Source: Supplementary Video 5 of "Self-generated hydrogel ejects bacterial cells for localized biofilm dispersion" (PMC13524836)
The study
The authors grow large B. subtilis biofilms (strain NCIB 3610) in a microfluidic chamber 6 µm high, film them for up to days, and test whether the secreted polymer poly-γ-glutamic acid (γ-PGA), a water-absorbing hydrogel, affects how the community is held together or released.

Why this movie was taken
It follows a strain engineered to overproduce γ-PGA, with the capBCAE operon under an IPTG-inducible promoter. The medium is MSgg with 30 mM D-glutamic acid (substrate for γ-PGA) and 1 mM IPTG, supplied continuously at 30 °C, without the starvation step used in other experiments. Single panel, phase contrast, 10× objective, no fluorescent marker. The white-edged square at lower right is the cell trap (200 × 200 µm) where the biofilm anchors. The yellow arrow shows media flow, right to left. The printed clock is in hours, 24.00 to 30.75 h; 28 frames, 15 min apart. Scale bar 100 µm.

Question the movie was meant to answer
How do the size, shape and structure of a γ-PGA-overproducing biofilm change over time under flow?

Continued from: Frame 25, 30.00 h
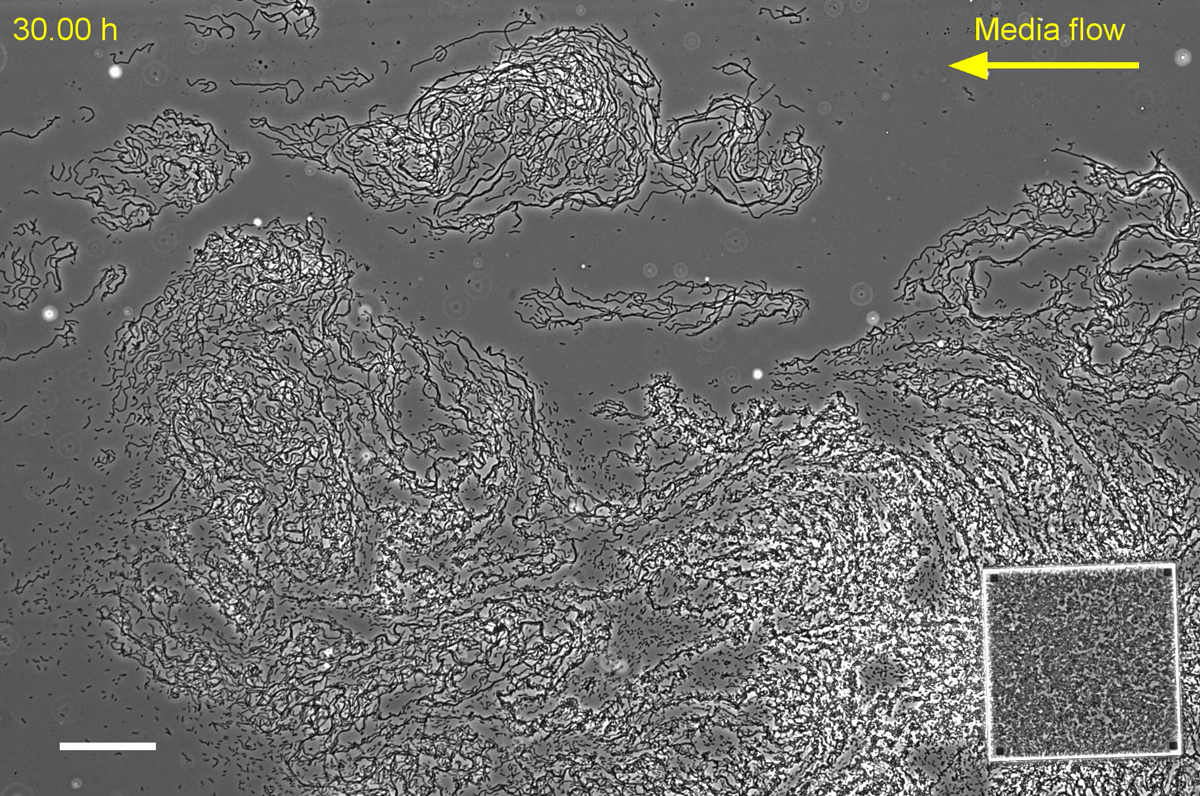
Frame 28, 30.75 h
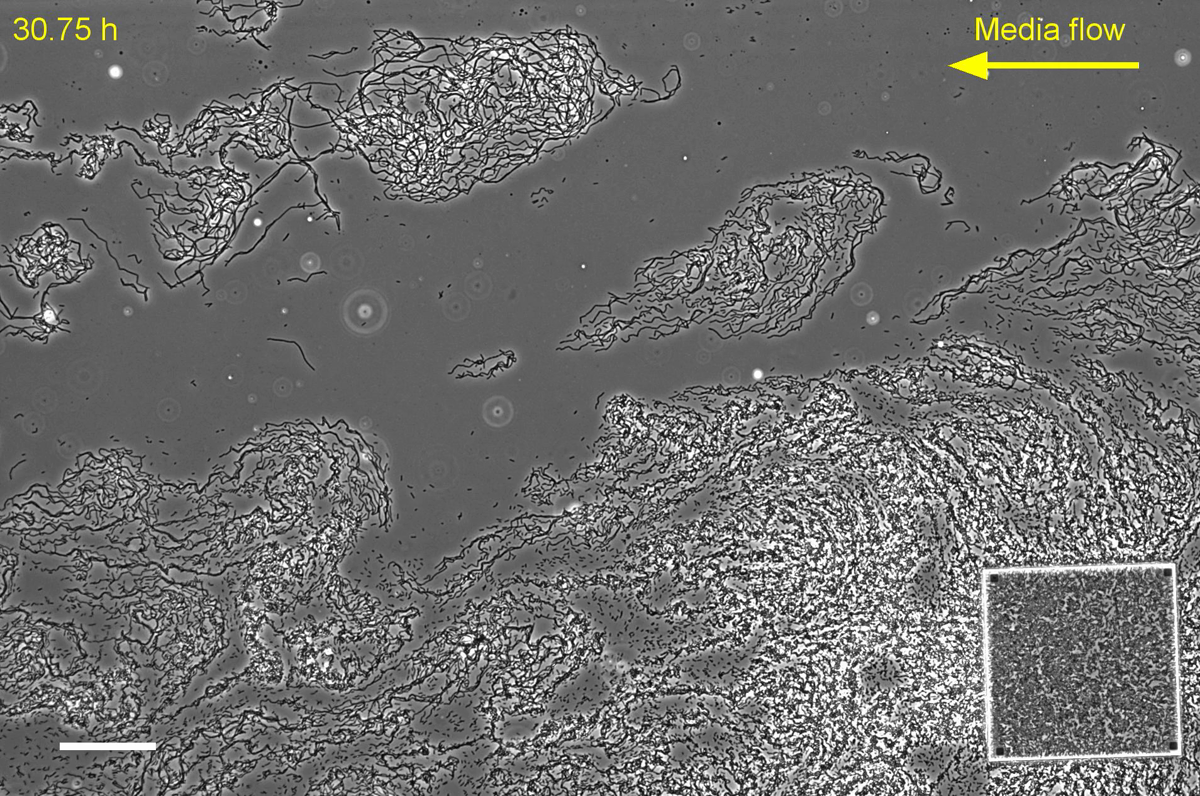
The biofilm now sheds repeatedly: its margin lifts, opens and tears while the core stays anchored. Upstream, by the trap, loose loops gather by 30.50 h into a broad arch over a cavity roughly 150 µm wide, dotted with short cells. Fifteen minutes later the arch has broken, and a compact raft about 340 µm long, probably its downstream part, lies in the open lane. This repeats the earlier lift-off and release, as expected if gel swelling and chain growth keep exposing weakly bridged tissue to drag.

Downstream, the foremost lobe flattens and its leading part slides beyond view within 15 minutes, while its trailing part stays attached. The last thin outer bridge from core to lobe snaps late, although deeper tissue still connects them.

The large raft I described as entering the flow stays almost in place, its centre shifting by little more than 10 µm per frame. Loose strands and tails spread around it by 30.50 h, and by 30.75 h its bulk is compact again, so detachment need not mean immediate washout. Packed cells still fill the trap, leaving a source for regrowth. The movie supports fragmentation with loose expansion under flow, but attributing it to γ-PGA requires comparison with uninduced or capBCAE-deficient biofilms.

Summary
Chained *B. subtilis* cells anchor in the trap and build a connected, spreading network while induced capBCAE should add water-absorbing γ-PGA, which is invisible here. From 24 to 26 h growth pushes out a dense tangle fringed by loops. From 26 to 27.75 h chains bundle along the rim, cavities open and short cells leave downstream. At 27.75 and 28.75 h rim arches lift away from the mass behind them, so pushing by the packed interior alone explains this poorly; the second is also carried downstream, so flow bending round the colony, chain growth and gel swelling all remain possible. By 29.50 h the biofilm reaches about 750 µm downstream and 500 µm sideways, and one arch has broken free. At 30.00 h the outer network tears from the core, and by 30.75 h a further raft detaches and the leading part of the foremost lobe slides beyond view. Weakly bridged tissue probably fails as it spreads and drag rises, while entanglement and matrix hold rafts together. Packed cells remain in the trap throughout.

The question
The movie answers the descriptive question clearly within its field of view, which cuts off part of the colony. Size rises until 29.75 h; by 30.75 h the attached margin facing open medium has fallen back to roughly 200 µm downstream of the trap but stays near 400 µm beside it. Shape changes from a compact fringe (24.00, 26.00 h) to arched lobes (27.75 h), whorls (29.50 h), then a ragged core with separate rafts. Structure loosens from packed chains to strands around cavities, mostly after 28 h. Whether γ-PGA causes this is answered only partly. Visible spread outside the trap grows about eightfold by 29.50 h, doubling about every 1.8 h, while the area of visible cells grows about sevenfold; crowded cells are hard to count, but multiplication seems to supply most of the spread. Known biology makes γ-PGA a plausible weakener: it drew fluid into NCIB 3610 colonies and seemed to reduce their robustness at 38 °C, with no such effect at 30 °C (PMC9759580). In the study's wild-type recordings chains stay connected for 12 h and a local opening releases single cells, but those biofilms are much older. Uninduced and capBCAE-deficient controls are needed.

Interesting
Cavities near the trap stay in place from 27.75 to 30.75 h while outer cavities move and vanish. They could be surface-bound gel plugs or pockets in nearly stationary tissue. Their persistence is clear, but the cause is a guess. Tracking cells and fluorescent beads, with γ-PGA hydrolase added, could separate these.

Long chains dominate the rim and rafts, whereas cavities hold many short cells. This could reflect different cell states or local chain breakage. In the study's wild-type reporter recording, rim chains carry the matrix reporter and a dense inner channel the motile one; in agar colonies, γ-PGA-driven fluid lets motile cells swim (PMC9759580). The cavities' short cells may therefore be motile, but nothing here reports it. The difference is clear in the outer network, but cells in the dense core are hard to resolve. The same reporters with faster imaging would test it.

Detached pieces linger rather than washing out, from a small kinked chain that stays put for 45 minutes to the largest raft. Chamber contact, slow local flow or unseen gel tethers could hold them, so fragments might reattach and found new colonies. The slow movement is clear; settlement is speculation. Flow-tracking beads, γ-PGA staining and longer filming downstream would test this.

